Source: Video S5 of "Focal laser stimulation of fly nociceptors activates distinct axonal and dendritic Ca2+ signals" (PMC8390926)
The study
The authors use a focused 405-nm laser to make very local lesions in living, unanaesthetised Drosophila larvae (68–72 h after egg laying, held in a PDMS device). They film calcium in class IV dendritic arborization neurons, branched nociceptors under the cuticle, while varying the position, power and width of the laser spot.

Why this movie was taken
It belongs to the experiments in which the laser is aimed directly at the neuron, here at 40% laser power. The calcium reporter GCaMP6f (green, brighter when calcium rises) is expressed in class IV neurons (ppk-Gal4). Single panel, spinning-disk confocal, filmed at 8–10 Hz. The printed clock runs from -12 to 25 s; time 0 is presumably the 0.1–0.2 s laser pulse. The white dot probably marks the laser target (not stated). Larvae can move. Scale bar 50 µm.

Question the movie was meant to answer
Does GCaMP6f fluorescence in the neuron change after the laser pulse, and if so where, when and for how long?

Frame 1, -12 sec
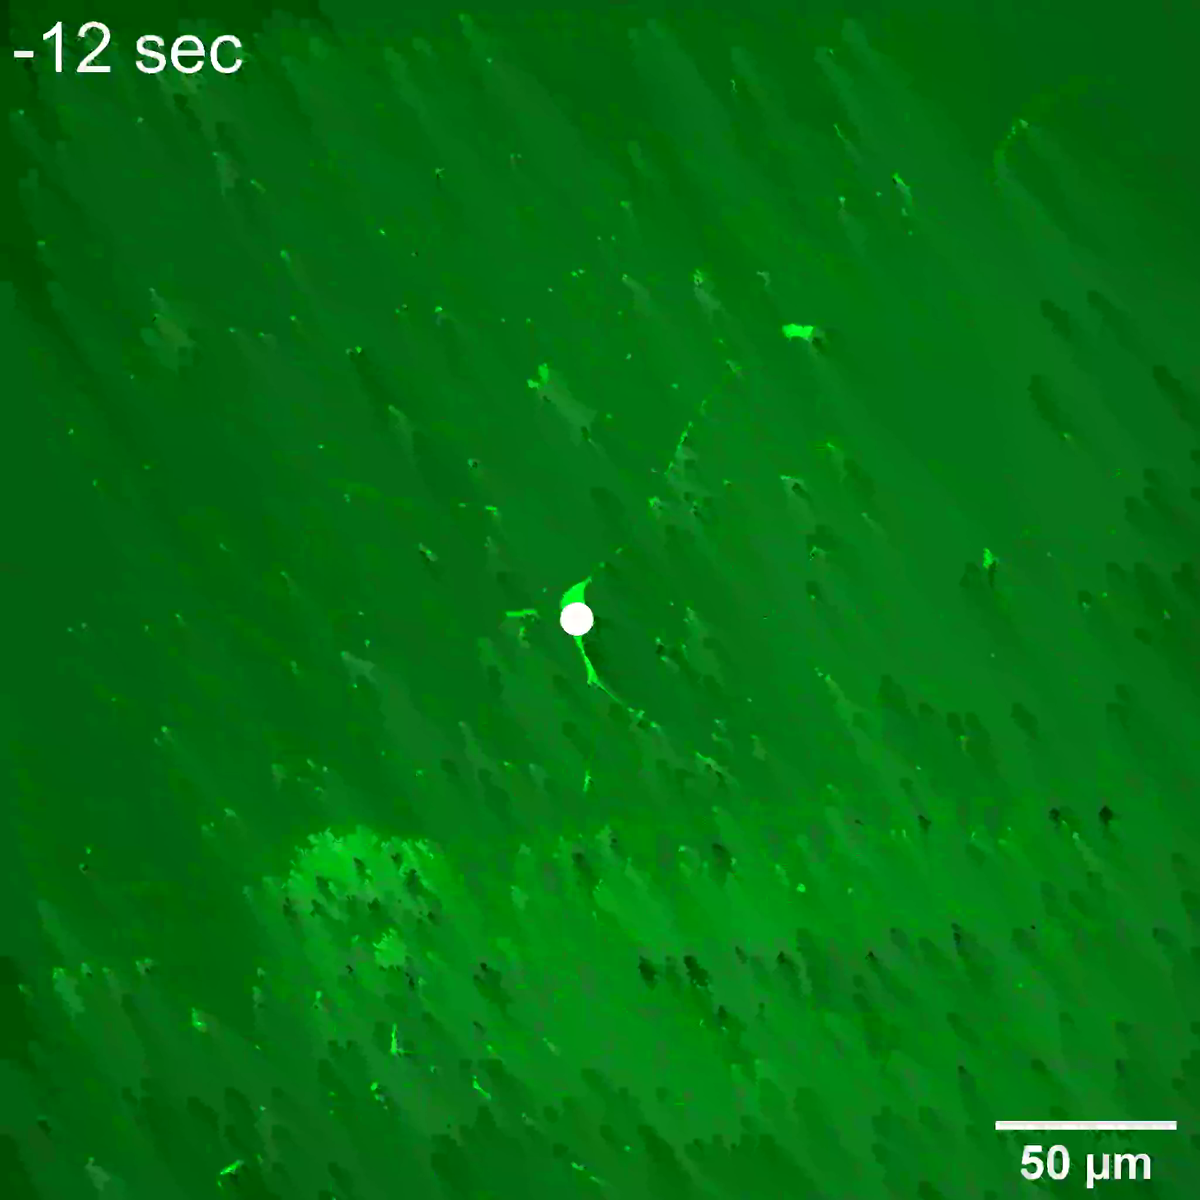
The class IV dendritic arborization neuron is a nociceptor that spreads a branched, nearly flat dendritic arbor beneath the larval cuticle, wrapping the body wall in a sensory net. In other work, harsh touch, heat and short-wavelength light open cation channels in these dendrites. The resulting depolarisation brings in calcium through voltage-gated channels, and spikes travel down the axon to the ventral nerve cord, where they can trigger escape rolling. GCaMP6f, driven by ppk-Gal4, reports the calcium part of that response, not the spikes themselves. The experiment asks what the neuron does when a focused 405-nm pulse hits it directly: such a pulse could activate light-sensitive pathways, heat the cell or tear its membrane, and each could raise calcium.

Twelve seconds before the presumed pulse, only what is probably the cell body, its lower part hidden by the target mark, and a process leaving it stand out, the process thinning within about 30 µm. Much of the field is smeared by compression, so the faint, broken segments elsewhere say little yet about resting calcium or about how far the arbor reaches. The diffuse glow probably comes from cuticle and out-of-focus tissue.

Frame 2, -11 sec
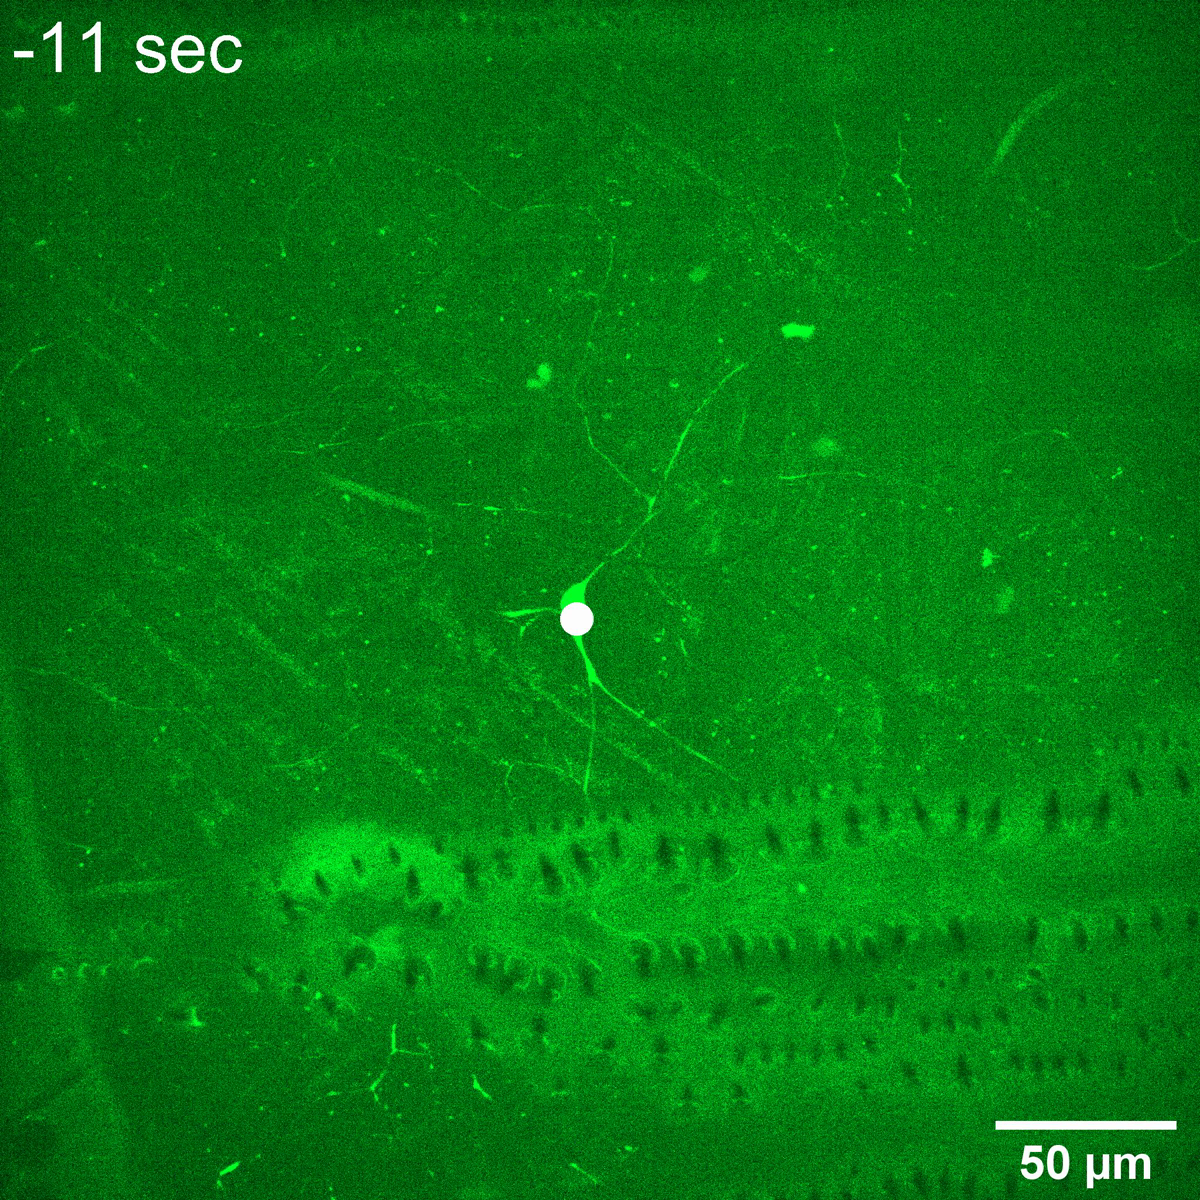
The neuron appears to be at rest, and its arbor can now be read for the first time: the cell body, the primary dendrites and scattered finer segments are visible, with no local flash. This frame, no longer smeared by compression, is the baseline for any later rise. The cell body is already so bright that much of it saturates the display, so a further calcium rise there could be invisible; the dendrites have room to brighten.

Several primary dendrites leave the cell body. One forks about 20 µm away, with a branch traceable for roughly 60 µm, while another runs more than 80 µm in the opposite direction and also forks. Their resting GCaMP6f signal fades into finer, interrupted twigs, probably because these hold little reporter or leave the focal plane.

The rows of dark pegs nearby look like denticles, the cuticular teeth larvae use for traction, so this is probably a ventral class IV neuron. The glow around them is probably cuticle rather than neuronal calcium.

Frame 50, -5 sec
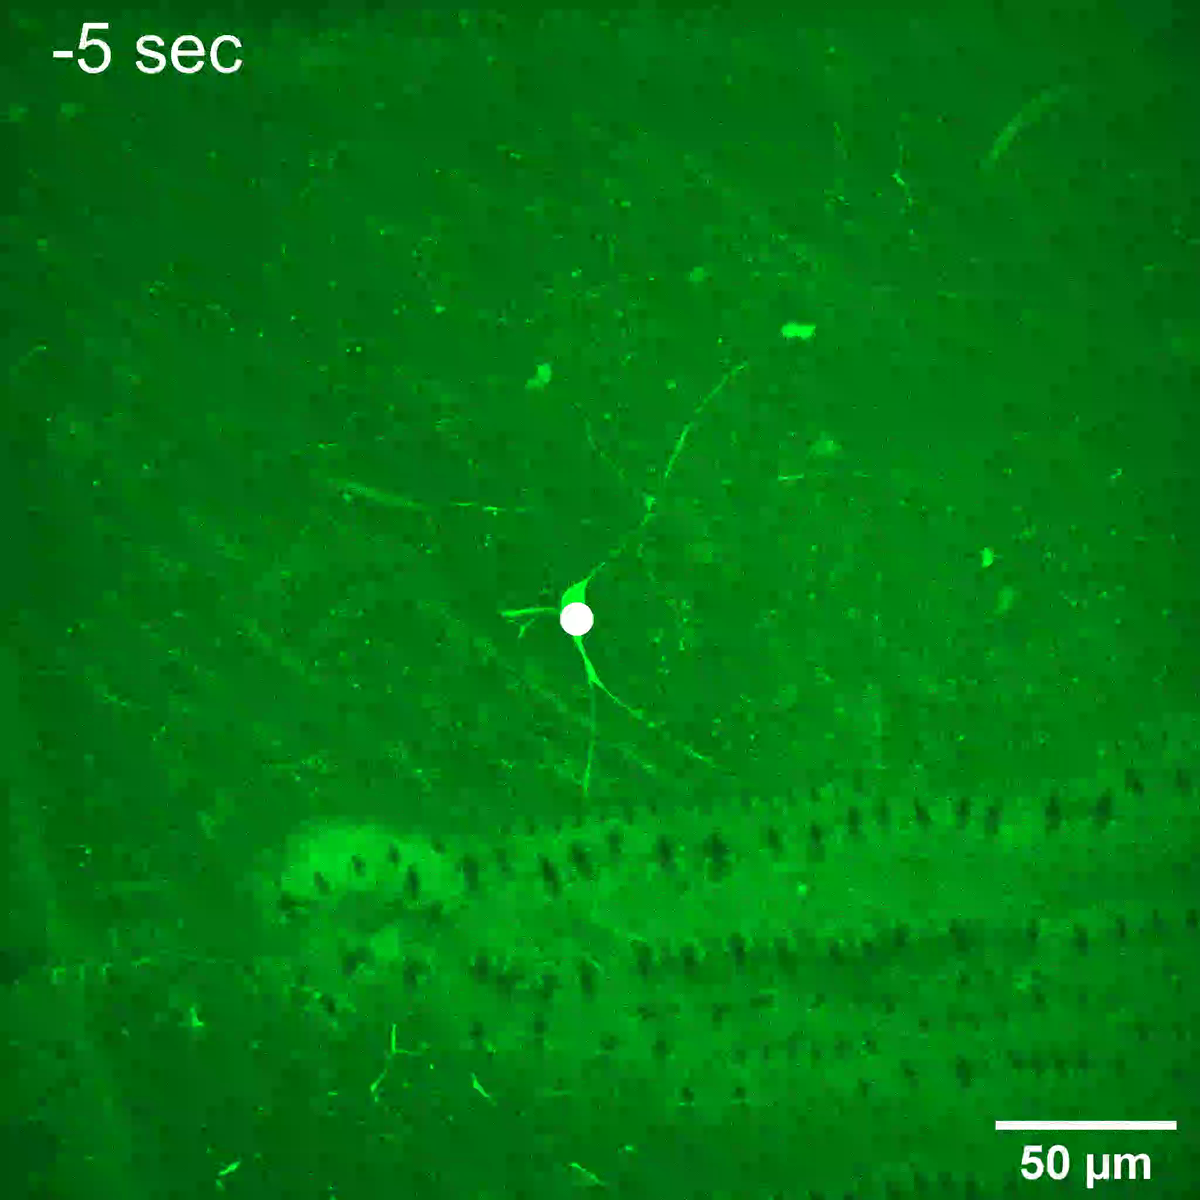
The class IV neuron stays at rest through these six seconds. The exposed part of its cell body and its primary dendrites show no GCaMP6f rise, and no local flash or spreading wave appears in the branches. The finest twigs look fainter, but the cuticle around the denticles loses detail too, so this is compression smoothing rather than falling calcium or dendrite retraction.

The steady signal suggests that neither confinement in the device nor the imaging light is driving a large, sustained calcium response, although small or very brief transients could go undetected. The cell body and denticle rows also hold their positions, so the unanaesthetised larva is not visibly crawling or contracting this part of its body wall. That matters because in other work class IV neurons can also respond to body-wall deformation. A clear rise after the pulse would therefore stand out against a quiet, nearly motionless baseline.

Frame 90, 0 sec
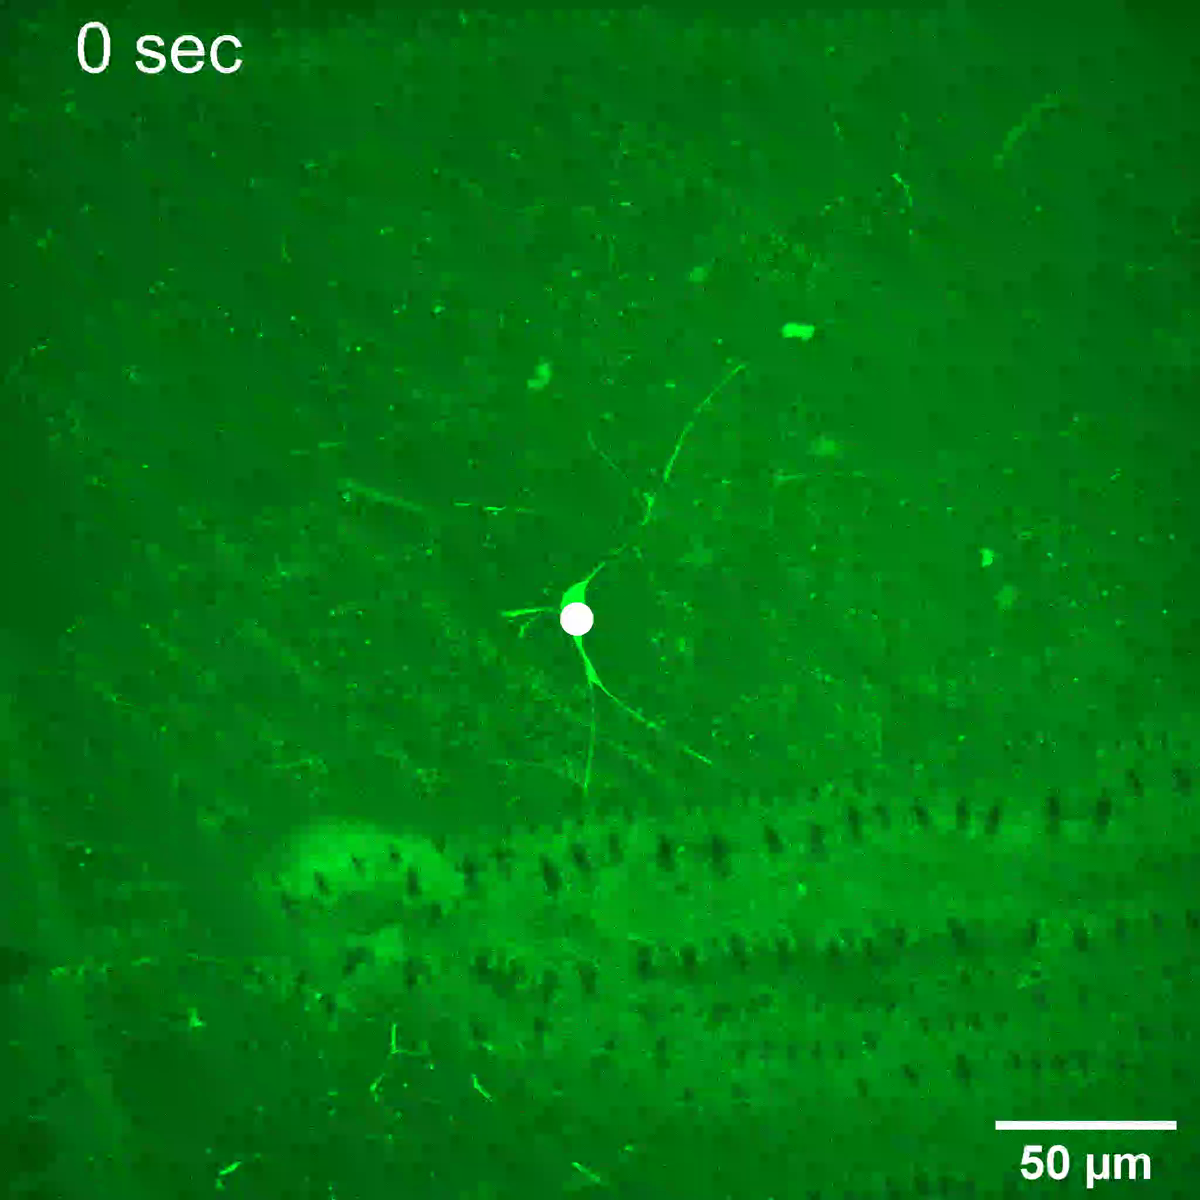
The class IV neuron is still at its resting calcium level as the printed clock turns to zero. The primary dendrites and their forks carry the same GCaMP6f signal as five seconds earlier, and the denticle rows hold their place, so the body wall has not flinched. The visible edge of the cell body is unchanged too, but it is saturated on the display and could hide a rise.

This does not show that the neuron ignores the laser. No laser light has yet been seen in the field and the target mark is still displayed. The clock drops fractions, so its first "0" may come almost a second before true zero, and the neuron has most likely not been hit. The mark also hides the lower part of the cell body, apparently the target, where a rise caused by membrane damage should begin. The dendrite bases just beyond the mark are therefore the most informative places to look next.

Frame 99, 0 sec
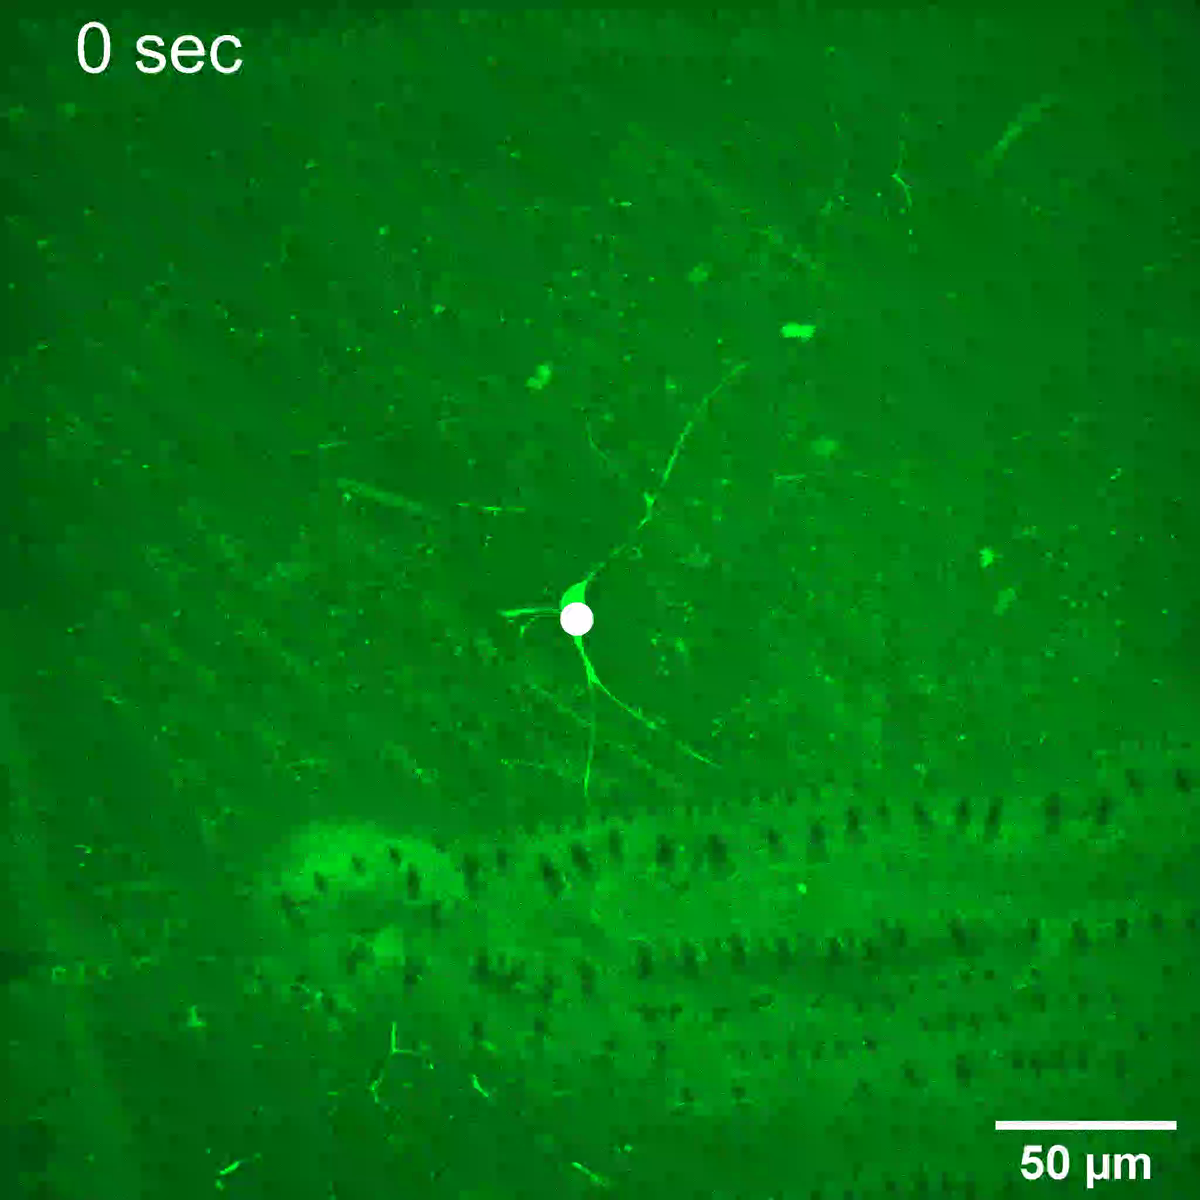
The class IV neuron remains at rest, because the pulse has apparently not yet arrived. Over about a second, still printed as zero, no burst of laser light crosses the field and the target mark stays in place. The dendrite bases and the forked primary branches keep their resting GCaMP6f signal, with no flash or spreading wave. The change in the faint background texture is a compression refresh spread across the cuticle, so it does not indicate activity in the fine twigs. The denticle rows also stay put, so the body wall has not visibly contracted.

The lack of response here therefore extends the quiet baseline and is not a failure to respond. The neuron is not firing spontaneously hard enough to lift its dendritic calcium, and the larva is not crawling, so neither should be mistaken for an effect of the laser.

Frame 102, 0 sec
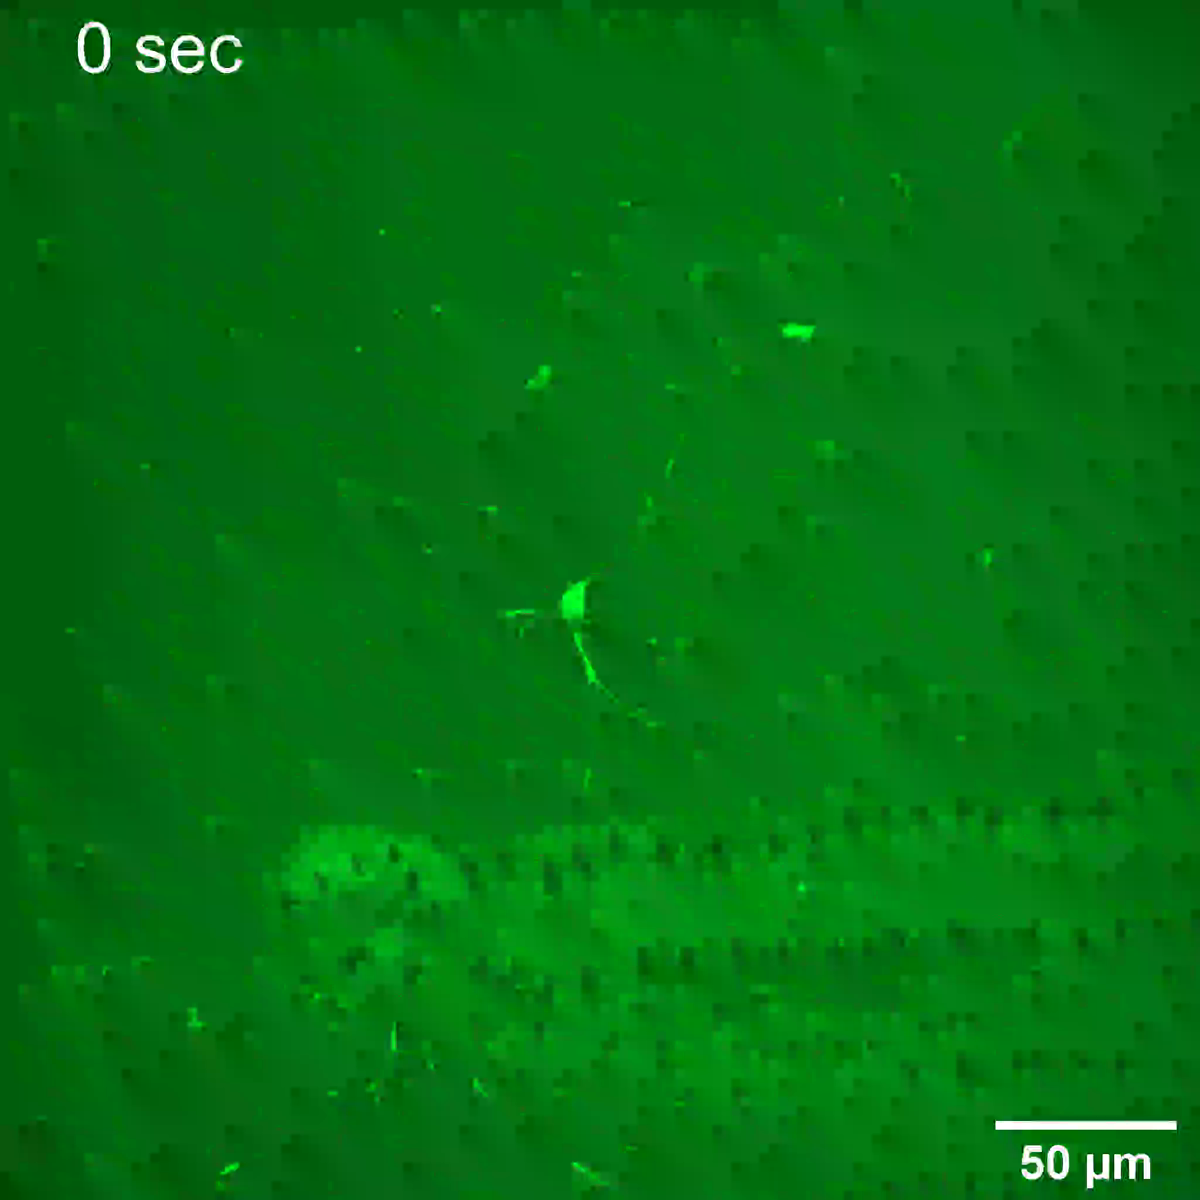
The class IV neuron has just been hit by the pulse, and its arbor has not yet responded. Within this interval the whole field goes white in a single frame, about an eighth of a second, as expected when a 0.1-0.2 s laser burst floods the camera with scattered light and excited fluorescence. The target mark is still up during that flash and gone in the next frame, so the flash very probably dates the stimulus. Everything before it was baseline.

In the first frame after the flash, no dendrite is brighter than at rest. The image is coarsely compressed, so small rises would be lost, but a strong arbor-wide rise is not there yet. Channels open in milliseconds, whereas calcium must accumulate and GCaMP6f must bind it before the dendrites brighten, so a delay of this length is expected.

The cell body is uncovered but saturated on the display, as it was before, so it cannot show an early rise at the target. Missing stretches of dendrite reflect the coarse image, not severing. The cell body and denticles hold their positions, with no visible body-wall contraction.

